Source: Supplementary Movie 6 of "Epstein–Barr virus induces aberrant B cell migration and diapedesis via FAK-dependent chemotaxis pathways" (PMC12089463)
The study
The authors infect human peripheral blood B cells with EBV in culture, embed them in a 3D collagen matrix, film them by time lapse, and use inhibitors and gene knockouts to test which signalling pathways play a part in cell behaviour.

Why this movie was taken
It is the drug-treatment condition. EBV-infected B cells were exposed to defactinib, an inhibitor of focal adhesion kinases (FAK1 and FAK2), at 3.5 µM for 30 min, then embedded in bovine collagen I (1.5 mg/ml) at high density (3 x 10E5 cells/ml) and filmed at 37 °C. Untreated infected cells at the same density were filmed separately for comparison. Single greyscale panel from a confocal microscope, apparently transmitted light; no fluorescent marker is described. The methods give one image per minute over 15 min; the file has 15 frames. No clock or scale bar is visible in the frames supplied, and the pixel size is not stated.

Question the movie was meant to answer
What are the shape and movement of EBV-infected B cells in collagen after exposure to a FAK inhibitor?

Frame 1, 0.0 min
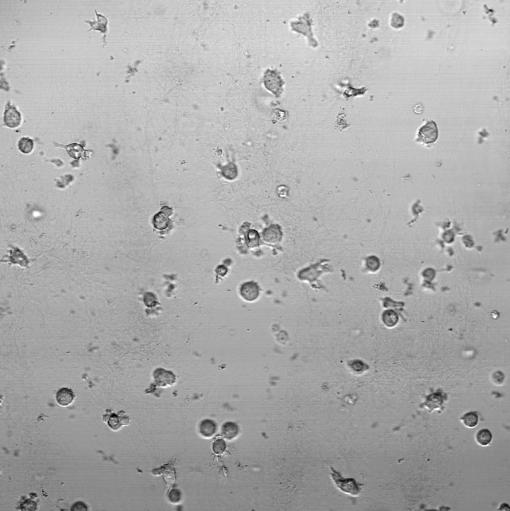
EBV-infected human B cells sit scattered in a three-dimensional mesh of collagen I. From other work, EBV's latent genes drive resting B cells to become enlarged, dividing blasts with altered adhesion and cytoskeleton. Lymphocytes in collagen usually crawl in an amoeboid way: actin pushes out a front, myosin contracts the rear, and strong integrin anchorage is often unnecessary. FAK1 and FAK2 (Pyk2, prominent in blood cells) relay integrin and chemokine-receptor signals to Src, paxillin and Rho-family GTPases. Defactinib blocks their kinase activity, so the experiment asks whether infected cells still need that signal to polarise, protrude and move.

After the 30-min exposure, the population is mixed. Many cells are round and smooth-edged, as expected of cells with little protrusive activity. Others are plainly asymmetric: one near the centre has a rounded body and several finger-like projections at one end, and others are tapered, spiky or lobed. Inhibition has therefore not left every cell spherical, though these shapes could predate the drug or reflect incomplete block. Most cells are solitary, with a few touching pairs and small groups. The knobbly cells and small fragments may include dying cells. One frame cannot show whether protrusions are active or cells are migrating, nor what the drug changed without the untreated movie.

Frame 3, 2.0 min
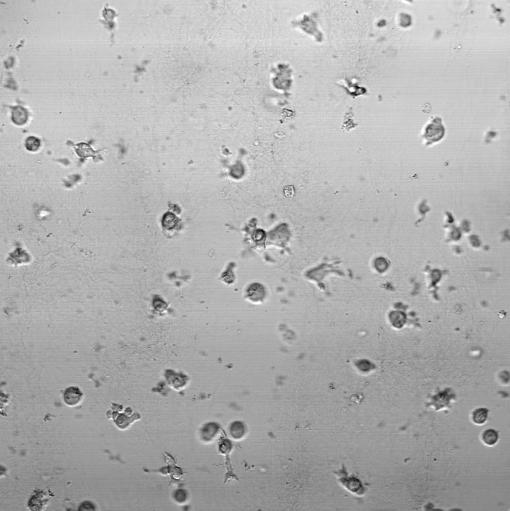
The infected cells are still remodelling their surfaces after FAK inhibition, within a minute or two, so at least some of the odd shapes are being made now and are not relics from before the drug. A cell beneath a round pair now has a long, thin process ending in a fork, where at first only short filaments and a separate-looking tip were in view. At its other end it raises fine processes toward the pair, and by 2 min the pair member they touch has lost its roundness and drawn away from its partner. Contact could have triggered or pulled this change, or it may be coincidence. The projection-bearing cell near the centre has narrowed as its fingers splay, and a cell in the central cluster has gone from round to angular. Actin polymerisation probably drives the thin processes; the rounded lobes on other cells could be pressure-driven blebs. The lobed cells that reshape are probably alive, though dying cells can bleb too.

Many other smooth cells stay round, and one has lost its pointed tip. The bodies, debris and matrix mostly shift together, which is sample drift, so shape change so far outpaces migration. FAK kinase activity therefore seems dispensable for some protrusion, unless the block is incomplete.

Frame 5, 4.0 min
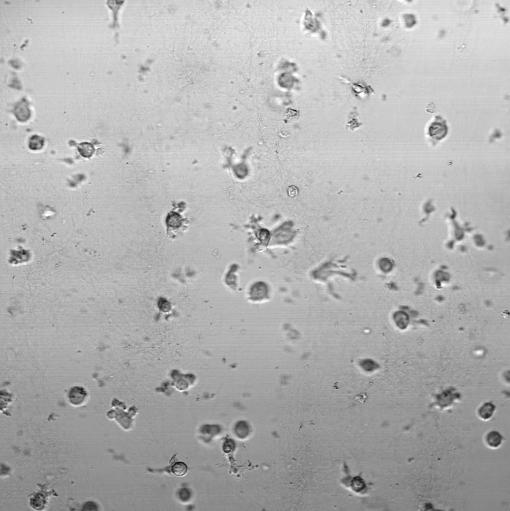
The FAK-inhibited cells are building and dismantling protrusions over a minute or so, mostly without carrying their bodies along. Below the round pair, the forked process collapses into a shorter, beaded strand, while the finger-bearing cell near the centre lengthens its fingers and a neighbour above and to its left extends two arms. Other cells round up: one elongated cell becomes compact, and another gathers into a sphere but keeps a long tail. Actin assembly probably drives extension, with actomyosin contraction and loss of attachment causing retraction.

The pair member that deformed at 2 min does not recover its sphere but divides its outline into several lobes, while its partner stays round. So roundness is not a fixed state.

At the top edge, toward the left, one cell body moves right up to the edge of the field and stretches into a stalk, while its foot stays in place in the drift-corrected matrix. This is the best sign so far of cell-body translocation, and the fixed foot suggests that the rear was still held. Weak or short-lived grip on collagen could explain the activity with little travel elsewhere, but untreated cells may cycle similarly, so this cannot yet be assigned to FAK loss.

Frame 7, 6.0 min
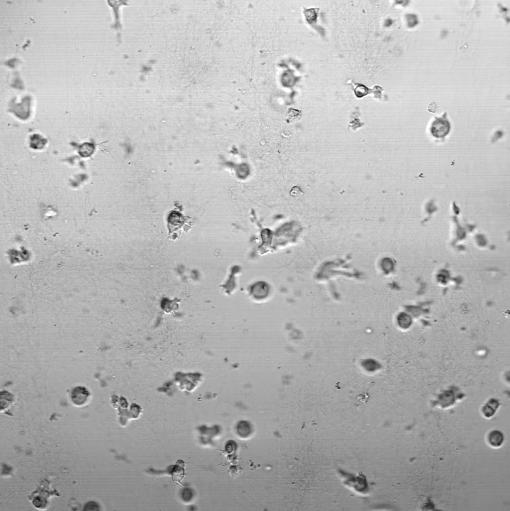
The FAK-inhibited cells are now reorganising whole cell bodies as well as surface projections. Near the top edge, a lobed cell stretches by 5 min, then gathers into a compact head with a trailing tail, its body shifting away from the tail by more than the shared drift. That is a polarised, amoeboid-like shape, probably made by frontal protrusion and rear contraction. A nearby bright-edged cell pushes out a lobed extension on a narrow neck, perhaps through a collagen gap. Low in the field, a round cell with one projection becomes a finger-tipped spindle, and the tailed sphere loses its roundness.

Polarity is shifting in the central cluster. The dark, many-fingered cell reduces its fingers to one long process, while a pale ruffled lobe spreads from its opposite side, so retraction and outgrowth are probably competing within one cell. The two-armed cell loses its upright arms and keeps a sideways one. A cell that began as a rosette of small lobes, low and toward the left, empties its body into three larger lobes; cytoplasm pressed into blebs by contraction would do this. Many smooth cells barely change. Polarisation therefore persists after defactinib, but sustained travel remains unproven.

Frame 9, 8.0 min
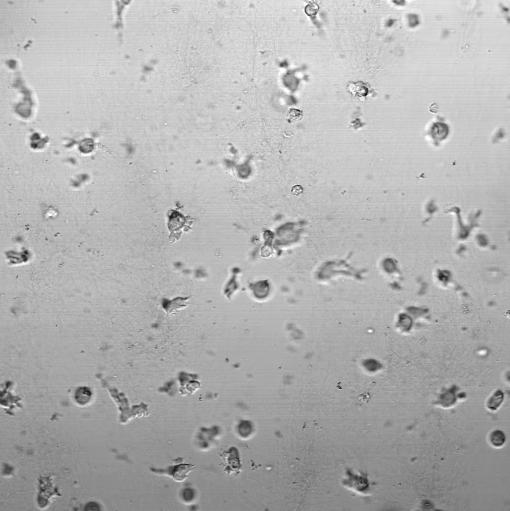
The FAK-inhibited cells keep switching between compact and extended forms, and one now shows modest, directed displacement. At the top edge, the tailed cell's rounded head advances over both minutes, by about a third of its diameter and beyond the drift, with the tail still trailing; rear contraction probably helps carry the body forward.

The rosette-derived, three-lobed cell low in the field opens into a V, then sends out a long, tapering arm, so its lobes were a stage in active reshaping. Near the centre-left, a compact cell becomes a wedge with pointed fingers opposite its fading tail, probably by actin-driven protrusion. At the left edge, a smooth round cell turns ragged between 7 and 8 min.

The dark cell in the central cluster withdraws its long process altogether while the ruffled lobe opposite fills and rounds. Its outgrowth has therefore changed ends, and cytoplasm probably flows from the old body into the new lobe. The narrow-necked cell, in contrast, gathers into a lobed body rather than completing a squeeze through. Several smooth cells stay quiet, so responses, viability or drug effect probably differ between cells.

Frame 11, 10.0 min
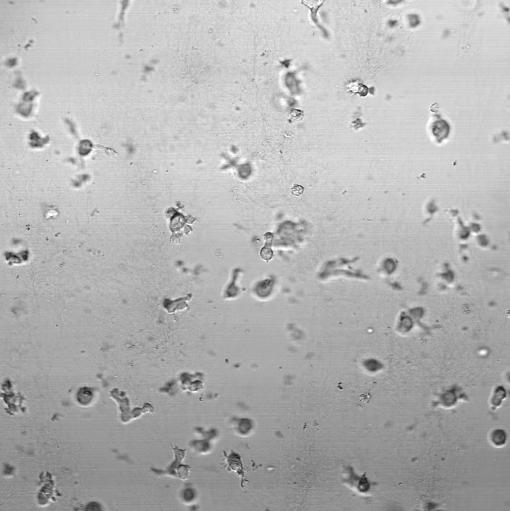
The FAK-inhibited cells can still change the direction of protrusion within a minute. Low in the field, a cell with a sideways taper raises a new arm by 9 min; by 10 min it is long and fork-tipped, and the body has gathered into a ball at its base. Its neighbour splays several fingers, then keeps mainly one long process. Actin assembly probably builds these arms, and competition among them may leave one dominant.

At the top edge, the advancing head keeps moving until it is cut off by the field, its visible part becoming branched while the tail lengthens slightly. The tail may be lagging because its release is slow, though FAK loss is only one possible cause.

The dark cell in the central cluster completes its change of polarity: its new lobe swells into a smooth ball while the old body shrinks to a small cap on a narrow neck. The ball grew out of that single cell, so this is one cell moving its cytoplasm, perhaps through a collagen gap, and not two cells touching. Retraction continues elsewhere: the V-shaped cell shortens its long arm, and the branched cell near the right edge breaks into lobes. Most bodies still travel little.

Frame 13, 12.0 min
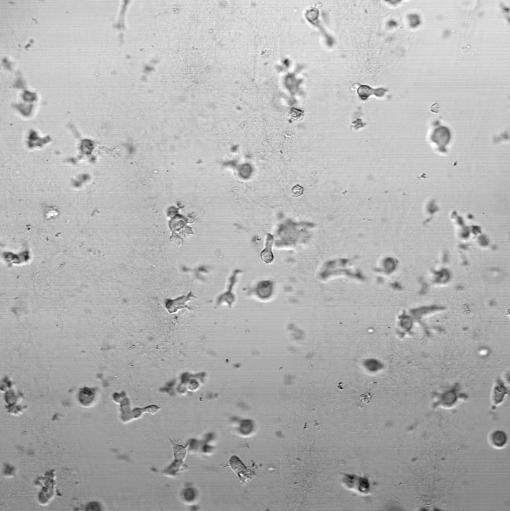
The FAK-inhibited cells can reverse or re-aim their polarity within one to two minutes. The tailed cell at the top edge loses its branched front and a rounded head comes back into view, while the tail end swells into a bulb and pushes outward by about half a head diameter. The former rear is therefore becoming a front, not just releasing slowly. Just below, a bright-edged cell withdraws its ruffled lobe by 12 min as a small bud on its opposite side grows into a necked, tapering extension. Local actin assembly and contraction-driven cytoplasmic flow probably combine here.

Some bodies do move. Near the right side, a smooth round cell shifts by about a third of its diameter away from a stationary fragment, its small bud enlarging in front, so rounded cells are not necessarily immobile. Low in the field, the ball-shaped body moves into its new arm as the sideways taper shortens, and its spiky neighbour becomes a smooth cylinder with one ruffled end. FAK activity thus seems unnecessary for short steps, if the block is effective. T cells crawling in collagen without any inhibitor also oscillate in direction (PMC2276041), so reversal alone is not evidence of FAK loss.

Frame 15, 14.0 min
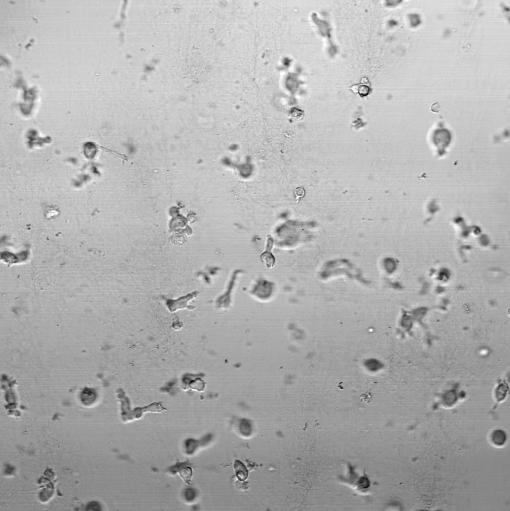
The FAK-inhibited cells are still polarising and reversing at the end of the movie, with no sign of a progressive shutdown. In the tailed cell at the top edge, the round head narrows, cytoplasm gathers mid-cell and the former tail end pushes out by a further three-quarters or so of a head diameter, completing the change of front. Just below, the bright-edged cell withdraws its necked extension within a minute, then raises two new lobes on other sides.

Protrusion type switches too. In a ruffled cell left of the central cluster, splayed fingers give way to a rounded lobe, perhaps as contractile pressure overtakes actin-driven extension. At upper left, a many-armed cell withdraws its upper arm and puts out new processes below, while its wavy filament becomes a straight, fork-tipped process, possibly pulled taut by a grip on collagen, which would mean some attachment survives.

Just below the cluster, a large round cell that has been budding on and off becomes angular again. To its left, a slender cell's body keeps drawing away from its fixed, hooked end, making the cell longer. Others stay quiet. Shape dynamics thus persist after defactinib with little net travel for most cells; whether FAK loss limits persistence needs the untreated movie.

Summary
EBV-infected B cells in collagen change shape through actin-driven protrusion, actomyosin contraction and variable grip on the matrix; that machinery is inferred here, since only outlines are visible. After defactinib the population was mixed at 0 min, with smooth round cells beside fingered, tapered and lobed ones. By 2 min, one member of a round pair had deformed where a neighbour's thin processes touched it, and it was lobed by 4 min. From 4 to 10 min, a dark cell in the central cluster lost its fingers and moved its contents into a new lobe on its opposite side, becoming a dumbbell. At 8 min, the tailed cell at the top edge had a compact head that had moved beyond the shared drift, and a former rosette low in the field had opened into a V with a long arm. Between 10 and 14 min, the top-edge cell reversed, its tail end swelling and advancing by more than a head diameter. Some cells stayed quiet, and most bodies travelled little.

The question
The movie answers much of the question. After FAK inhibition, infected cells ranged from round and smooth to elongated, branched, lobed or fingered, and many switched form within minutes (0, 4, 8, 10 and 14 min). Movement was mainly local: protrusion, retraction and short body shifts, with reversal in the top-edge cell. Most of the early common displacement was sample drift, strongest between 0 and 4 min. Defactinib at this dose therefore did not abolish protrusion or polarisation.

The companion movies suggest that travel was reduced. After drift correction, about 80% of the area occupied by cells and debris at the start was still occupied 14 min later with defactinib, against about half in untreated infected cells at the same density and about 86% in resting B cells; chance overlap would be about a quarter in each. In the untreated movie, cells crossed the field and left or entered focus, one elongated cell moving about two of its own lengths in 5 min. So the treated cells stayed restless in shape but mostly near where they began, as expected if FAK activity helps turn protrusion into travel. This compares single movies, and focus and cell depth differ between them. It does not prove cause, and there is no proof of FAK block here; fifteen minutes is also short for measuring migration.

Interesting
1. The upper-left cell's thin process was nearly straight at 10 min, wavy at 12 min and straight again at 14 min, as the cell withdrew its upper arm and put out processes below. This could be a tether that slackens and tightens, implying grip without full FAK activity, or repeated regrowth. Confidence is moderate for straightening, low for tension. Laser cutting with labelled actin and collagen would test recoil.

2. One member of the round pair was smooth at 0 min, deformed at 2 min when touched by a neighbour's processes, lobed at 4 min and elongated by 14 min, while its untouched partner stayed round. Contact may have triggered the change, or activity may be a switchable state linked to contractility, latency programme or cell cycle, or reflect early injury. Confidence is high for the change and its timing, low for cause. Longer imaging with viability, EBNA2/LMP1 and cell-cycle reporters would help, as would scoring how often contact precedes shape change.

3. The central dumbbell was one cell that changed polarity: fingers withdrew from one side (4–8 min) as a lobe grew on the other, swelled to a ball by 10 min and drew the remnant after it to 14 min. It may be squeezing through a collagen gap, or converting a large bleb into a new front. Confidence is high that it is one cell and not a touching pair, low for the mechanism. Confocal reflection of collagen with membrane and nuclear labels, plus ROCK inhibition, could separate these.

